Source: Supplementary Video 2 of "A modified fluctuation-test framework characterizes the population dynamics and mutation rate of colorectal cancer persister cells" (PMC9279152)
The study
The authors combine cell-based assays and mathematical modelling to study how colorectal cancer cells that survive targeted therapy ("persisters") behave as a population, and to measure their mutation rate.

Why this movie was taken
It follows individual persister cells live. WiDr clone B5 (human colorectal cancer, BRAF V600E) was treated with 1 µM dabrafenib (BRAF inhibitor) plus 50 µg/ml cetuximab (anti-EGFR) for 14 days; surviving cells were then labelled and filmed with drug pressure maintained. Left panel: NucBlue, nuclei (blue, false colour). Middle: CellEvent, a live reporter of caspase-3/7 activation used to detect cell death (green, false colour). Right: merge. One representative field, inverted widefield microscope, 20× objective, one image every 45 min. The printed clock is in days, from 0.03 to 4.22. Scale bar 200 µm. White arrowheads were added by the authors to guide the eye to cells of interest.

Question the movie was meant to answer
What do individual persister cells do over several days under drug: does their number or state change, and if so, in which cells and when?

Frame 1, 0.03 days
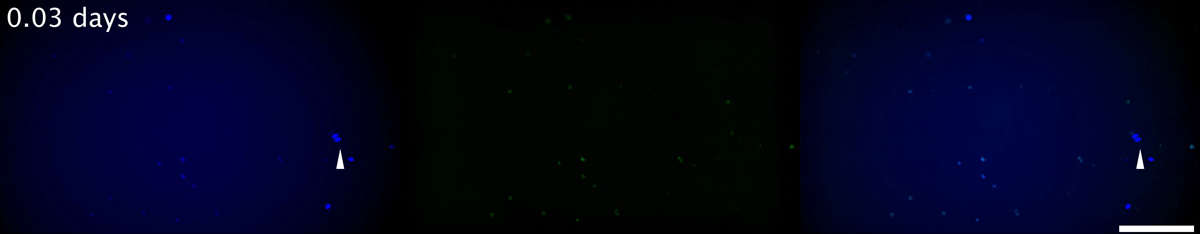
WiDr cells carry BRAF V600E, which keeps MEK–ERK signalling switched on and drives proliferation. In colorectal cancer, blocking BRAF alone relieves negative feedback and lets EGFR reactivate the pathway, so dabrafenib is paired here with cetuximab. Most sensitive cells stop dividing or die; persisters survive, in other work usually through a reversible drug-tolerant state rather than a resistance mutation. The film tests whether survivors simply sit arrested, or whether some divide and some die while the drugs remain. NucBlue binds DNA and marks nuclei; CellEvent becomes fluorescent on DNA once caspase-3/7 cleaves its DEVD peptide, so it reports apoptotic execution.

After 14 days of treatment, the population is already sparse. Only a handful of nuclei stain strongly with NucBlue, including a touching pair or bilobed nucleus at the arrowhead and a few isolated ones, and these show little or no CellEvent signal in the merge, so they are the best candidates for living persisters. Many smaller, dimmer bodies, including those in the close-up, carry faint NucBlue, and several coincide with CellEvent; they are probably remnants of cells killed earlier, though weak staining or autofluorescence could contribute. A single frame cannot tell whether the arrowhead pair are recent sisters or neighbours, nor whether any survivor is cycling.

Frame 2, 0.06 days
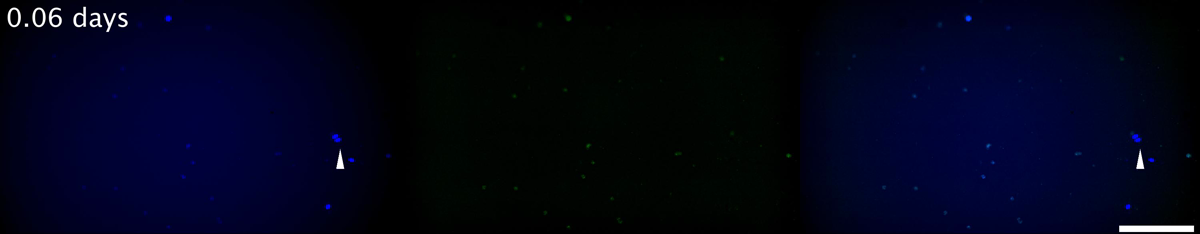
One strongly stained survivor, the isolated nucleus at the top of the field, may be starting to activate caspase-3/7. Its CellEvent signal is stronger than 45 min ago, so it now looks mixed in the merge while its NucBlue stays compact and bright. If real, this would be a persister entering apoptosis after two weeks on drug, but one step could also reflect a focus change or a drifting remnant overlying it. It is therefore less secure as a survivor than the first note implied.

The other bright nuclei, including the arrowhead pair, hold their positions and remain without clear CellEvent, with no sign of division. That fits attached, living cells, and 45 min is too short to call them arrested. The small, dim CellEvent-positive bodies instead shift in different directions, some by tens of micrometres, supporting their identity as loose remnants of dead cells. Their rearrangement is probably passive drift rather than new death.

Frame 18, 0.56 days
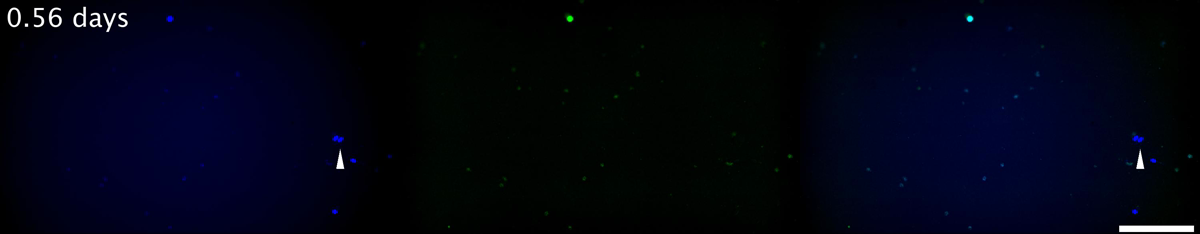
One persister has now committed to apoptosis. In the isolated cell at the top of the field, CellEvent climbs steadily, reaching the limit of the display by about 0.22 days; the total signal keeps growing more slowly until about 0.4 days, then levels off. Because the signal persists on the same nucleus, which moves only about 5 µm, it strengthens the earlier tentative reading and makes focus change or passing debris unlikely. A rise spread over roughly nine hours suggests that executioner caspases keep cleaving substrate for hours before the dye bound to DNA levels off, though display saturation hides the true peak. NucBlue remains compact, so the nucleus has not yet dispersed.

The other strongly stained cells stay CellEvent-negative, so death is asynchronous under the same drugs. The arrowhead pair reorients while remaining in contact, and the lowest nucleus shifts by about 20 µm, probably reflecting slow cell movement. Neither shows a division. The dim remnants drift less after about 0.3 days, consistent with debris settling.

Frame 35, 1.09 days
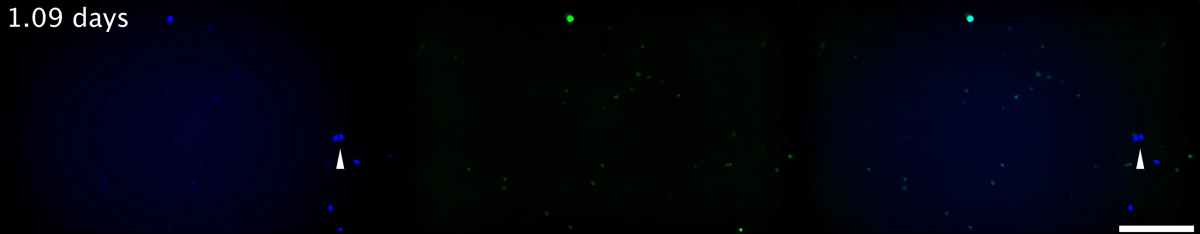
The four surviving persister nuclei neither divide nor die over these 12 or so hours: the arrowhead pair, its neighbour and the lowest cell all keep strong NucBlue without clear CellEvent. The pair resolves more clearly into two nuclei while reorienting, which favours two cells (or a binucleate cell) over one bilobed nucleus. Nuclear number has not changed, so this is not mitosis. Small shifts of the others, roughly 10–20 µm, fit slow motility of attached cells.

The new object near the lowest cell is not a daughter or a newly dying persister. It appears near the far side of the field by 0.59 days already positive for both dyes and travels nearly 900 µm in about 12 hours, at times more than 100 µm in 45 min, far faster than its attached neighbours or any crawling epithelial cell. It is probably an apoptotic body or detached cell, dead before it arrived and carried by medium flow. Some debris is therefore still mobile, although most remnants have settled. The caspase-positive cell at the top stays bright and fixed in place.

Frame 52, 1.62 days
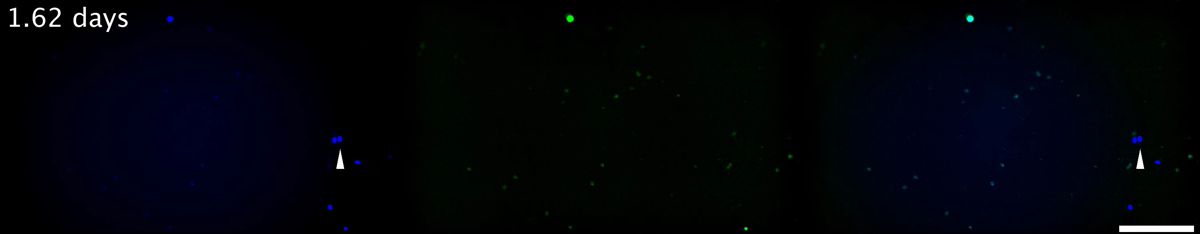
The survivors stay alive but non-dividing: the arrowhead pair, its neighbour and the lowest cell still make four NucBlue-bright nuclei without clear CellEvent, and none condenses, splits or gains a daughter. Untreated WiDr cells usually divide about once a day, so 1.6 days without a mitosis points to arrest or very slow cycling. Low ERK output probably limits cyclin D1 and holds cells in G1, but neither dye reports cell-cycle phase, and four cells are too few to exclude rare division.

The lowest cell moves roughly 10 µm out and back while nearby objects barely shift, which favours slow crawling by a living cell over stage drift. The pair stays in contact, with only slight reorientation.

The caspase-positive body that swept in earlier stops near the bottom edge by about 1.19 days, fitting a dead cell that has settled or snagged. The top cell stays CellEvent-bright and in place, and no further persister enters apoptosis.

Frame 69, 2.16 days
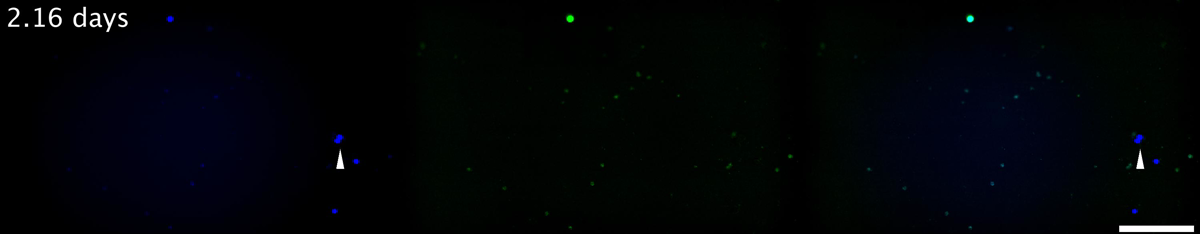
The persisters remain alive and non-dividing but are clearly motile. The two nuclei at the arrowhead stay side by side until about 1.81 days, then turn in one direction through roughly 135° by 2.16 days, without separating. Other bright objects do not turn with them, so this is local movement. Two adherent cells crawling around each other would explain it, as would one binucleate cell turning. Nuclear stain alone cannot separate these, and the pair still counts as two nuclei, so the turn is not a mitosis.

The neighbouring cell steps about 15 µm away by 2.06 days and returns, while the lowest cell ends about 16 µm from its start. Active movement with no CellEvent signal suggests that the drugs restrain proliferation without shutting down the cytoskeleton or metabolism.

The caspase-positive body at the bottom edge is gone by 1.84 days, so its settling was temporary and it probably drifted out of view. The top apoptotic cell stays bright and fixed, and no further survivor dies.

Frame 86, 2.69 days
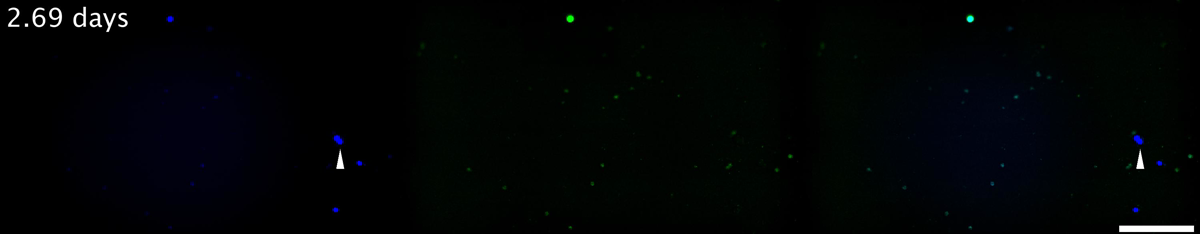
The persisters are still alive and non-dividing, and one shows its clearest crawling so far. The pair's neighbour moves about 30 µm toward the pair by 2.34 days, then reverses and ends about 40 µm farther out by 2.69 days. Its nucleus is partly hidden by the arrowhead at closest approach, so it was not lost. A speed of roughly 5–8 µm per hour with a reversal, while nearby debris stays still, fits a cell repolarising its actin-driven protrusions better than flow or stage drift. The lowest cell wanders about 10 µm either side of its position.

The touching pair turns smoothly through roughly a right angle without separating. Repeated turning suggests sustained force generation, probably from adherent partners or one binucleate cell.

All four nuclei remain NucBlue-bright without clear CellEvent, and none divides. Motility and proliferation therefore stay uncoupled under drug, probably because migration needs less ERK output than cell-cycle entry. The apoptotic cell at the top is unchanged.

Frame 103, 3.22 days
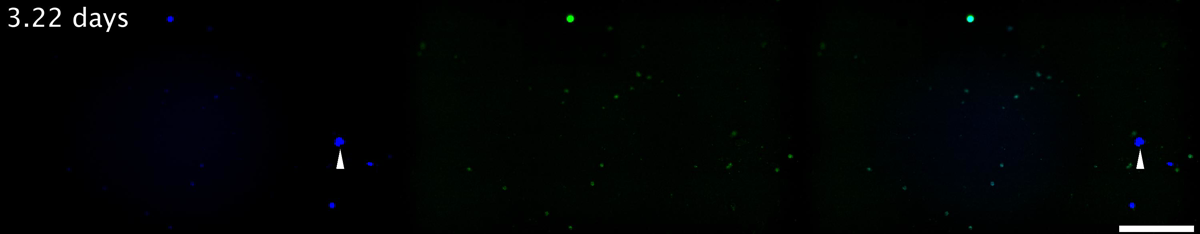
One of the arrowhead cells probably divides near 3.0 days. Until 2.88 days its NucBlue nuclei keep turning slowly as a pair. They then enlarge and by 2.97 days stand as two bright bodies, one broader than the other. In the next 45 min they become a single wide mass, whose NucBlue area peaks at 3.03 days about 30% above the start of this interval. The mass tightens from 3.06 days into a lobed cluster, still about a tenth larger than the pair was. Nothing so abrupt happened in the preceding days of gradual turning, and the hour-scale change fits mitosis better than nuclei sliding over each other. A persister pair of another WiDr clone filmed by the same authors follows a similar course, enlarging, abruptly compacting and then showing extra nuclei. No chromosome plate is resolved and CellEvent stays absent, so overlap remains possible but caspase-driven collapse is unlikely. In BRAF-mutant melanoma, some cells likewise re-enter the cycle and divide occasionally under dabrafenib (PMC7979728).

The neighbour crawls about 28 µm further outward. A small faint body keeps a little ahead of its nucleus, as if held at the cell's leading edge. The nucleus lengthens along the path, but it was about as elongated during the first two days, so this is ordinary shape change rather than death. The lowest cell wanders up to about 20 µm. The apoptotic top cell is unchanged.

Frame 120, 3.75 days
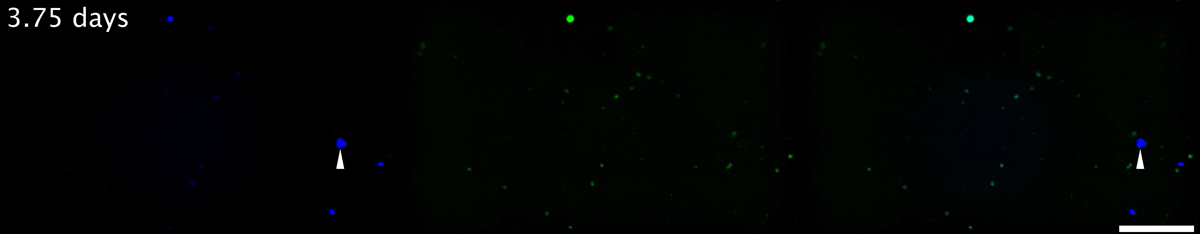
The persisters stay alive and motile, and the arrowhead cluster keeps the extra lobe it gained near 3.0 days. Its NucBlue mass stays compact and three-lobed, about 15% larger in area than the two nuclei were before 2.9 days, and it changes outline without splitting. Lasting for more than half a day, this fits a third nucleus left by a completed division better than a passing overlap or a cell held in mitosis, which usually lasts an hour or two. A single multilobed nucleus remains possible. Caspase-3/7 stays silent there.

The pair's neighbour completes a directed migration step. It moves roughly 30 µm further away, fastest up to about 3.56 days and slower after. Its nucleus shortens and brightens modestly as it slows, still without clear CellEvent, as expected of a living nucleus reshaping during crawling; refocusing could contribute.

The lowest cell becomes more restless. It makes repeated excursions of about 20 µm and steps of roughly 8 µm per 45 min, about twice its earlier pace, and ends 18 µm from its start. Its NucBlue nucleus is also about 15% larger than over the preceding day. This could reflect DNA synthesis before a division, flattening or a change of focus, and the stain cannot tell which. The top apoptotic cell is unchanged.

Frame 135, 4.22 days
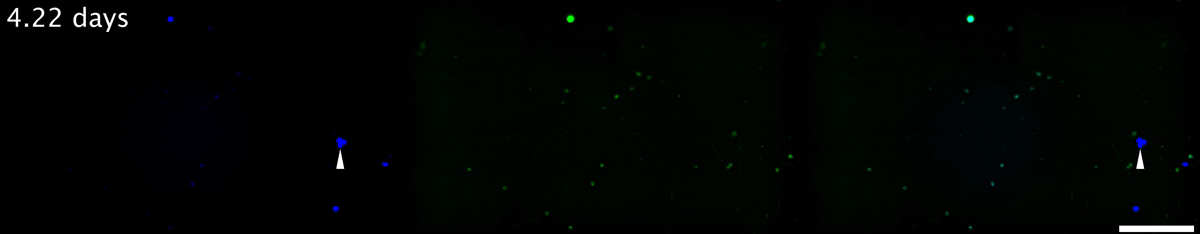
The persisters end the film alive and motile under drug, and the arrowhead cluster probably holds a third nucleus. Its three-lobed NucBlue outline persists to the end, changing in arrangement but not splitting, and CellEvent stays absent. More than a day after the abrupt change near 3.0 days, the lobes and the larger NucBlue area remain, which supports one completed division with the daughters still in contact. No chromosome plate or separation was resolved, so a multilobed nucleus remains possible.

The neighbour slips back slightly, then advances, ending roughly 11 µm farther out, so its directed run has slowed. The lowest cell darts back and forth by 10–15 µm with little net progress. Its nucleus is now about 30% larger in NucBlue area than before 3 days and changes outline from image to image, but it stays a single body. It may be growing toward a division, as pairs of WiDr persister nuclei do in the authors' film of another clone, or simply spreading.

No new cell clearly activates caspase-3/7, and the top apoptotic cell is unchanged. Over four days, this field shows one early death, lasting survival and one probable division, consistent with slow cycling in a minority of cells.

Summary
WiDr cells depend on BRAF V600E signalling through MEK–ERK. Dabrafenib plus cetuximab blocks BRAF and the EGFR feedback that would otherwise rescue the pathway. After 14 days, this field holds about five strongly NucBlue-stained nuclei among small, dim bodies, many CellEvent-positive, probably remnants of earlier deaths.

The isolated cell at the top activates caspase-3/7 from about 0.06 days, reaches the display limit near 0.22 days, levels off by about 0.4 days, and stays bright and in place to 4.22 days. No other persister becomes clearly CellEvent-positive.

The remaining four nuclei show no division for nearly three days, consistent with arrest or very slow cycling, although their cells move. The arrowhead pair turns repeatedly while in contact. Near 3.0 days it enlarges and abruptly reorganises into a three-lobed cluster that lasts to the end, so one of its cells probably divided. Its neighbour ends roughly 90 µm from its start. The lowest cell moves about twice as fast after 3.1 days, and its nucleus ends about 30% larger.

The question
The movie answers partly. Persister number and state change little under drug, and differently from cell to cell. One cell enters apoptosis early: CellEvent is weak at 0.03 days and bright at 0.56 days. The others stay without clear CellEvent to 4.22 days. Those frames show the death and the survival clearly.

One slow division is probable. The arrowhead cells form two nuclei until 2.97 days, a single wide mass by 3.00 days with about 30% more NucBlue area at its peak, and three lobes to 4.22 days. In the authors' film of another WiDr clone, a similar pair enlarges, compacts abruptly and ends as four nuclei. No mitotic plate or separating daughters are resolved here, and a multilobed nucleus could look the same. One field with about five cells cannot give birth or death rates.

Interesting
First, persisters keep moving while hardly dividing. The neighbour runs, reverses and then advances with a faint body kept just ahead of its nucleus, as if held at its leading edge. I am confident of the movement, not the mechanism. SRC is a candidate: it is activated, and drives resistance independently of ERK, when BRAF with or without EGFR is blocked in BRAF V600E colorectal cells (PMC9970872), and blocking it together with BRAF reduces WiDr migration (PMC12322152). Tracking cells with ERK and cell-cycle (FUCCI) reporters, with SRC inhibitors, would test it.

Second, the arrowhead nuclei stay together for four days, turning without separating, and gain a lobe within an hour or so. Adherent sisters, one of which divided, explain this best, but a binucleate or multilobed cell after failed cytokinesis is not excluded and would matter for genome stability. The enlarged nucleus of the lowest cell might be another cell preparing to divide, or one that has only spread. A membrane marker, H2B reporter and DNA-content measurement would separate these.

Third, the apoptotic nucleus stays compact and attached for four days, perhaps because few neighbours are near to engulf it. I am sure it persists, unsure why. Adding phagocytes or varying density would test this. Its death began soon after labelling, so undrugged and unlabelled controls should check for dye or light toxicity.

